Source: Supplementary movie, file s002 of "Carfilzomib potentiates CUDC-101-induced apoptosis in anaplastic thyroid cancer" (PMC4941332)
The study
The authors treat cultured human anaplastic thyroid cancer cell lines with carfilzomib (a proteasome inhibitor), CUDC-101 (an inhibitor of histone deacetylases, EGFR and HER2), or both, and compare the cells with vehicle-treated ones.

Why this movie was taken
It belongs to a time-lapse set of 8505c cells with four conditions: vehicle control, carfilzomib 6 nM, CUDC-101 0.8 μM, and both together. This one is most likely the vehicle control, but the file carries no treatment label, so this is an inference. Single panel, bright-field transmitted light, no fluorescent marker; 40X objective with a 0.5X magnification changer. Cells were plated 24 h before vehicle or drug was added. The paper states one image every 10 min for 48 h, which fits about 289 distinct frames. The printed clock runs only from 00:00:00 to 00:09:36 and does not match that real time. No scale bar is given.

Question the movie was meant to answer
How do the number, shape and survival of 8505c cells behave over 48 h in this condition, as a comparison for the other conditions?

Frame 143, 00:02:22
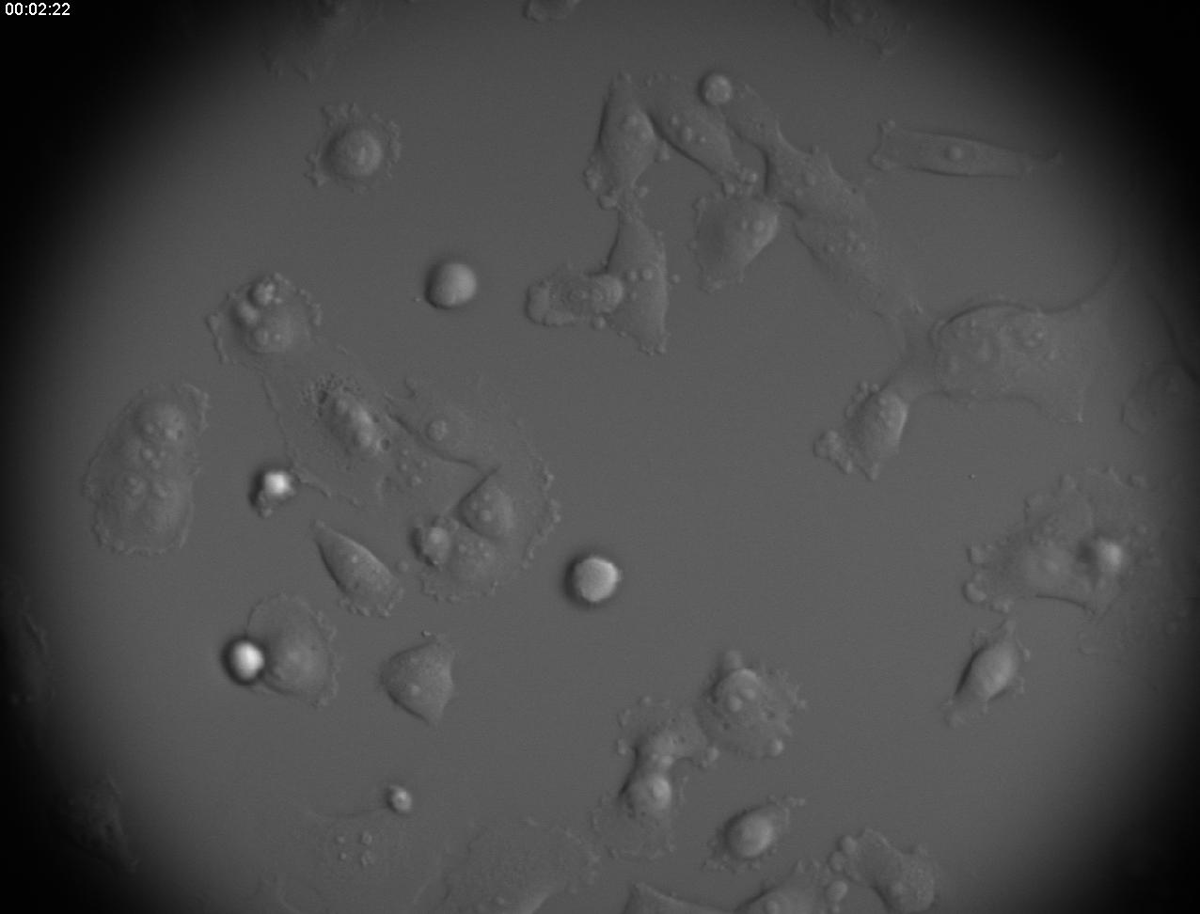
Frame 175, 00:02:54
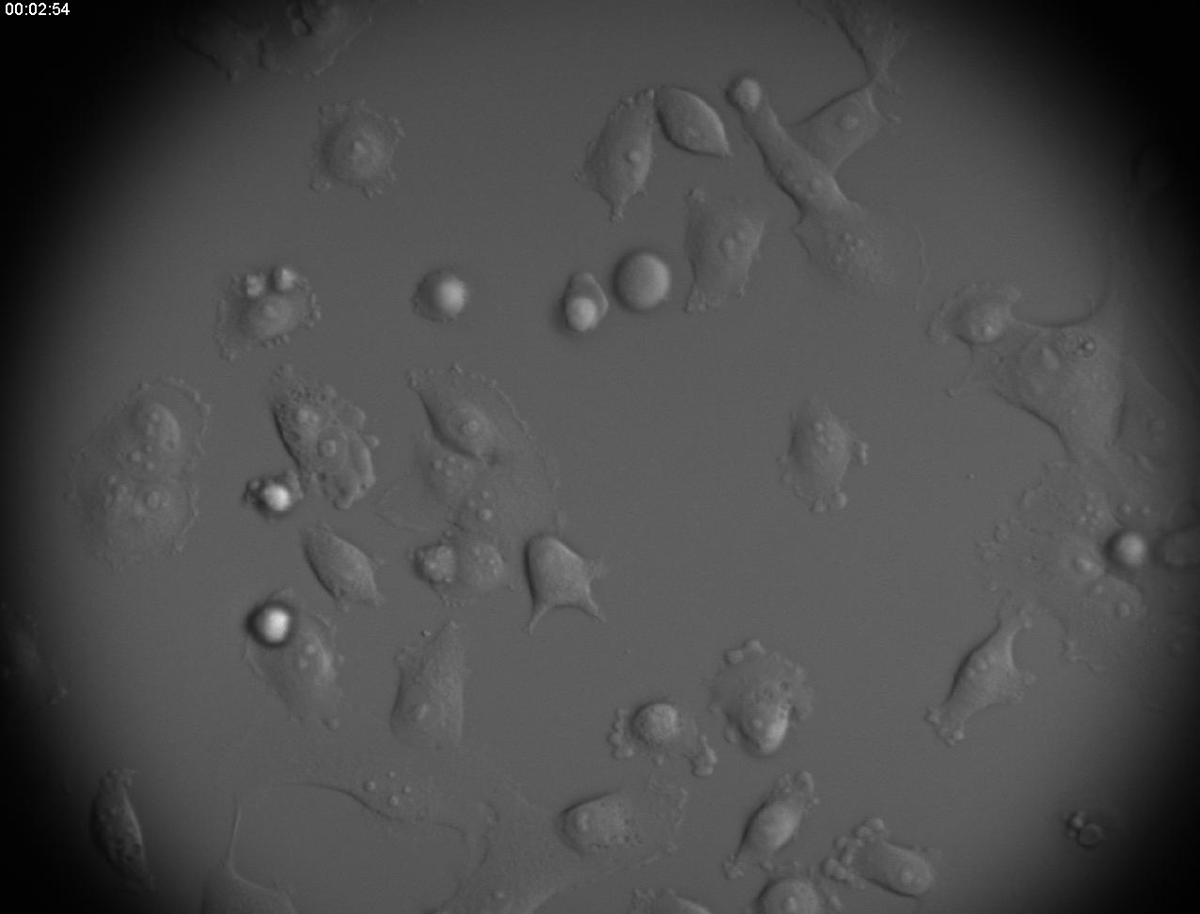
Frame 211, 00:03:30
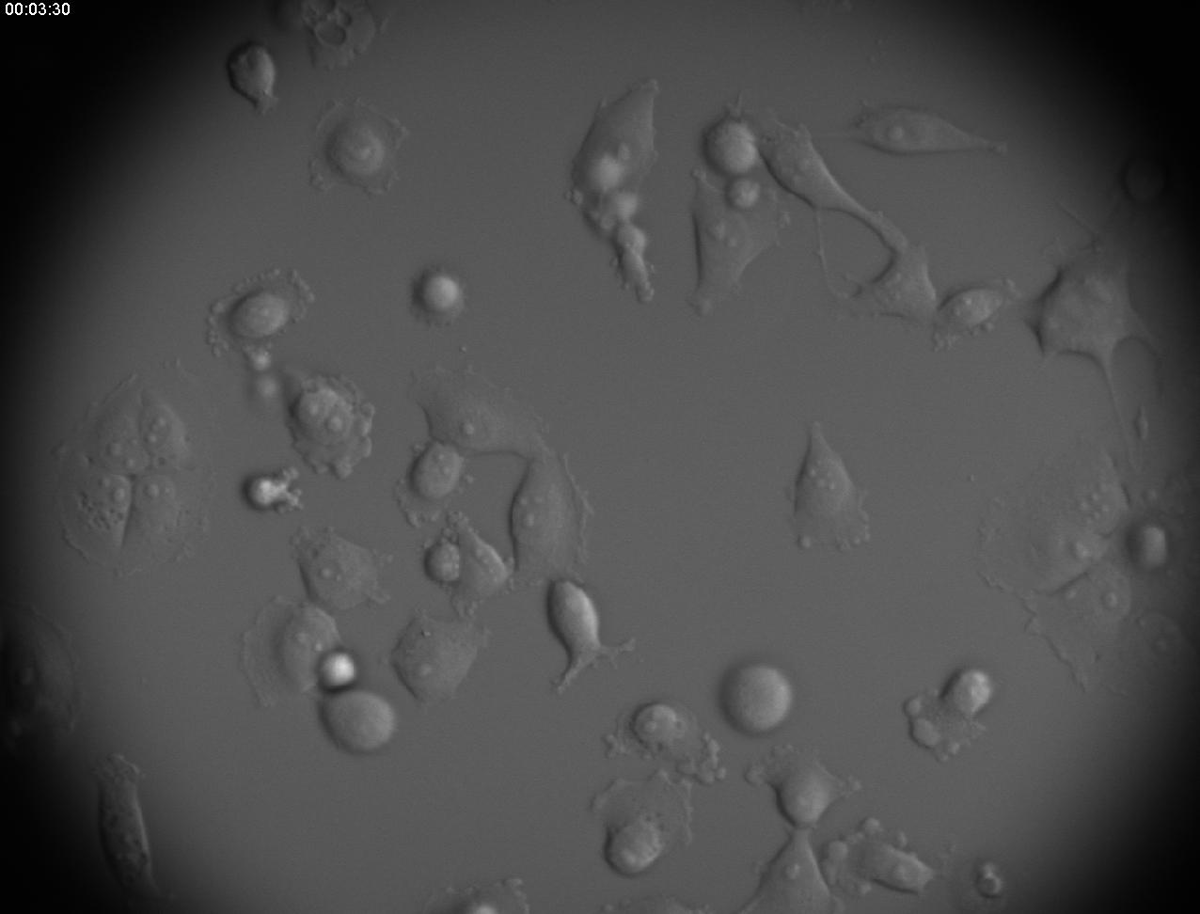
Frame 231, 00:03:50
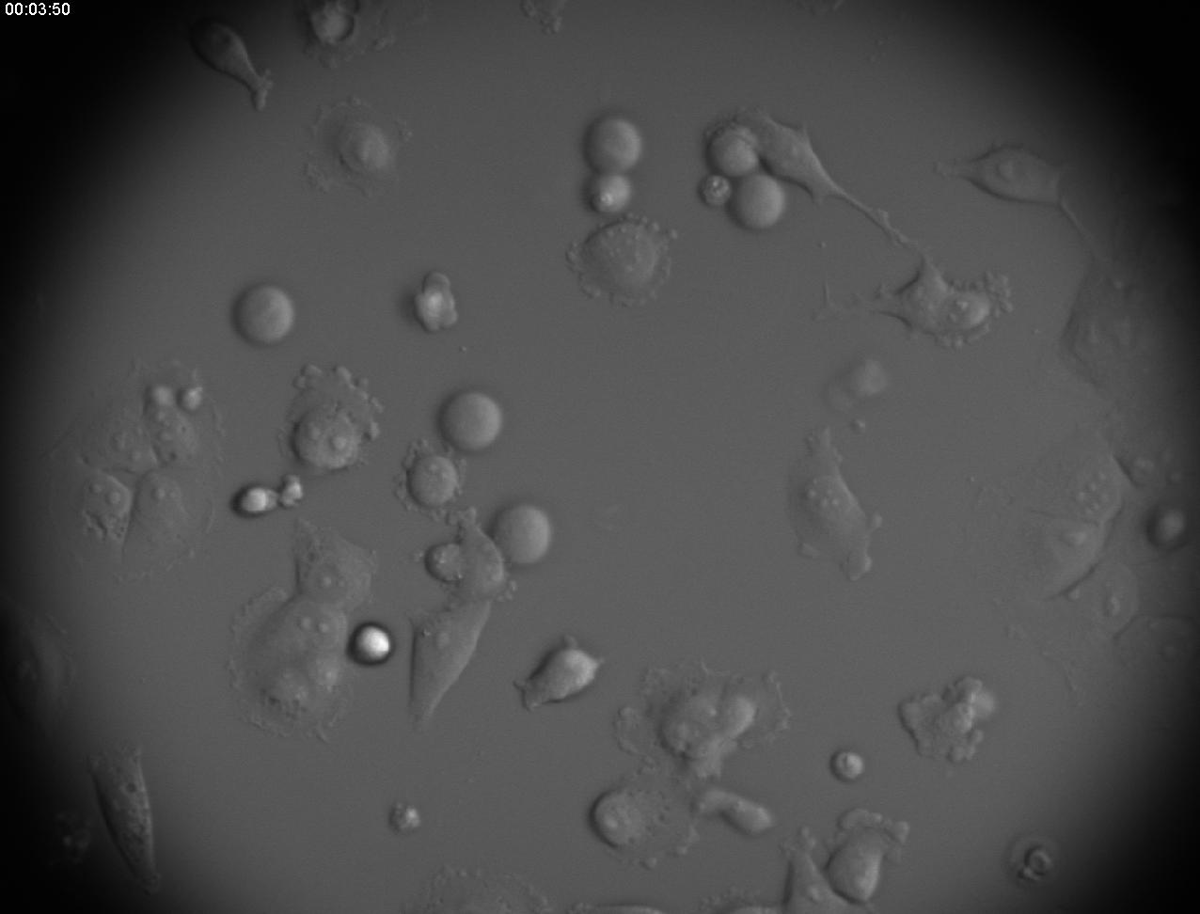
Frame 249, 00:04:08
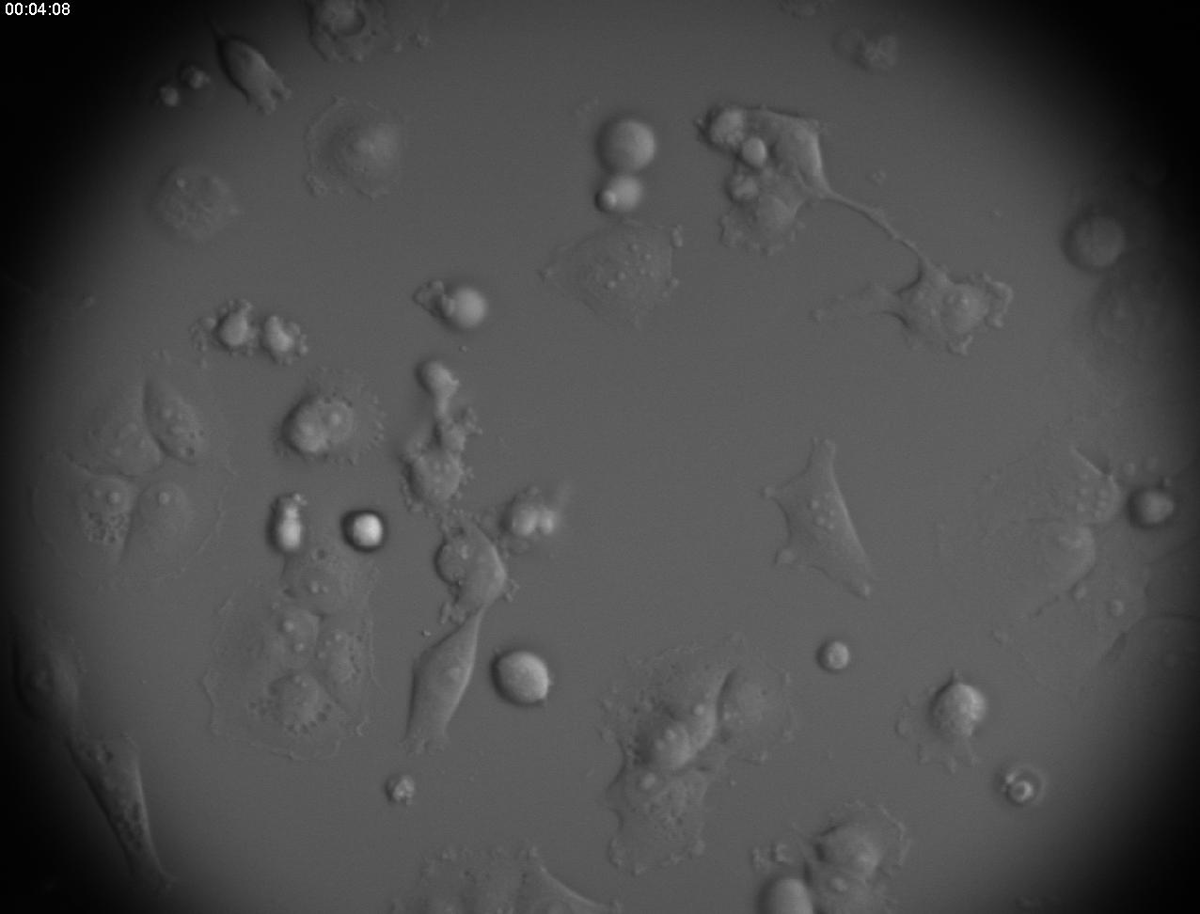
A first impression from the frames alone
Mitotic lull, then a slow, violent cohort, then brisk division again. Seen in notes and sheets: early cells split within a few frames of rounding, few convincing divisions follow until about frame 205, and cells dividing up to about frame 335 mostly stay round for 13-31 frames. Later divisions are brisk again. Inference: a transient block delayed cell-cycle progress, then a cohort entered mitosis with impaired exit, and the block faded. Known: proteasome activity is needed for cyclin B destruction, and cells can make new proteasomes after inhibition. This pattern is unexpected for a vehicle control, but one field cannot identify the treatment.

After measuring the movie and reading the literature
Drug-treated cells divide normally, then slowly, then quickly
In one field of thyroid cancer cells given low-dose carfilzomib, dividing cells first stayed round for about 30 minutes, later (about 14 to 29 hours) for a median of about 85 minutes, and after about 34 hours for about 30 minutes again, with pauses in division before and after the slow group.

First, what speaks against the claim. The lull on its own is not beyond chance across the whole movie (P=0.066). A recheck found a second gap, frames 347-412, after the slow group, and the vehicle has a gap near 135-189. Division onsets clearly come in waves, but a drug block need not be the reason. Scoring was unblinded, in one field, without a chromatin marker.

The movie is not the vehicle. Figure 1 prints its first frame and frame 144 in the carfilzomib 6 nM row, which also sets the interval at 5 min.

What survives is the change in how long dividing cells stay round. With onset up to frame 104, 1 of 10 stays round more than an hour (median 30 min). From 172 to 347, 15 of 20 do (median 85 min). From 412 on, 1 of 16 does (median 28 min), or 2 of 17 if a cell that stayed two-lobed is counted as slow. In the vehicle up to onset 267 it is 2 of 27, and none of 13 in the overlapping window. Dropping five doubtful cohort cells leaves 11 of 15 (p=2e-5). At least five of the 20 tear into writhing lobes before respreading. Later in the vehicle some cells also stay round long in the crowded field; these were not scored.

The best explanation is sub-lethal carfilzomib slowing exit from mitosis in the cells that enter at about 14 to 29 h. The paper's blot shows ubiquitinated protein accumulating at 24 h in this line at this dose, and its flow cytometry shows G2/M at 37.9% versus 17.3%. Cyclin B1 in the lysate is unchanged. Cause and mechanism are untested here. The later quick divisions fit recovery of proteasome activity, known after pulse treatment, but equally fit survival of less affected cells or a bias toward clear events.

CUDC-101 also lengthens rounding, but from the start, so long rounding is not specific to carfilzomib; the order normal, slow, quick is what was seen only here.

All figures and all four movies were opened. The paper reports growth, ubiquitin, G2/M and caspase, but I found no mitotic timing. The nearest paper opened, PMC11239683, already shows long, ballooning mitoses with proteasome inhibitors. What is left as new is the time course in these cells. The first reader was right about the slow cohort and the later brisk divisions, right to suspect the proteasome, misled about the treatment, and not supported on a specific transient block. Blinded scoring of several fields with a chromatin reporter and proteasome activity every few hours would decide it.

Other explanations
1. The gaps are cohort structure (partial synchrony from plating or medium renewal) or chance. For: two gaps of 69 and 65 frames; wave starts at 172 and 412 are 20 h apart, about one cell cycle (inference); vehicle gap at 135-189. Against: onset is steady before frame 104 (7.3 expected in the lull, 0 found). Does not explain slow exit. 0.45 for the lull, 0.05 for the lengthening.
2. Long-rounded cells are dying or detached. For: no marker; one of 20 never divides. Against: 15 of 20 remain after dropping the doubtful ones, and the result stands; most start flat, furrow or bleb, and respread. 0.08.
3. General drug or culture stress. For: CUDC-101 lengthens rounding and some late vehicle cells stay round long. Against: vehicle in the overlapping window has 0 of 13 long. 0.15.
4. Late speed reflects selection of less affected cells, or choice of clear events. For: crowded field, hand-picked events, and dying cells (e.g. N3). Cannot be excluded. 0.5.
5. Large or polyploid cells are slow. For: giant vehicle cell, M17. Against: ordinary-sized cohort cells are slow. 0.1.
6. Frame or interval artefact: excluded for repeats and drift; the interval is fixed only at 12 h and the end.

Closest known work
Nearest: PMC11239683 (opened, passages read). SAME: carfilzomib or bortezomib, live single-cell mitotic duration (43 to 515 min with carfilzomib), G2 and M arrest, multipolar spindles, ballooning membranes. DIFFERENT: SNU449 liver cancer cells with labelled chromatin, stronger arrest, mitotic death. LEFT AS NEW: only the order normal - slow - normal, in 8505c under continuous 6 nM.
PMC11018354 (opened, passages read): proteasome activity recovers 12-24 h after pulse treatment. Differs: drug removed, no mitosis.
PMC4941332 (source, opened): G2/M and ubiquitin at one time point (24 h).
PMC5400573 and PMC5001836 (abstracts only): proteasome inhibition with mitotic arrest in AML; Nrf1/DDI2 compensation.
The authors' earlier carfilzomib-only thyroid paper was not found in the open set and could contain related data.

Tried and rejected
- Automatic round-cell tracking: mixed floating, dying and mitotic cells, not used for counts.
- Duplicate frames or drift: none.
- Gradual fading inside the cohort: no trend (rho -0.24, p=0.30).
- Lull as drug-specific from this field: not supported after the vehicle gap and the second carfilzomib gap.
- First version used 6 late events; 10 more were added. N3 was a dying cell, and N6 rounded at about 455-463 without a clear division; neither was counted.
- CUDC-101 as negative control: unsuitable.
- Not done: blinded scoring, late vehicle durations, s004 counts, a second field.

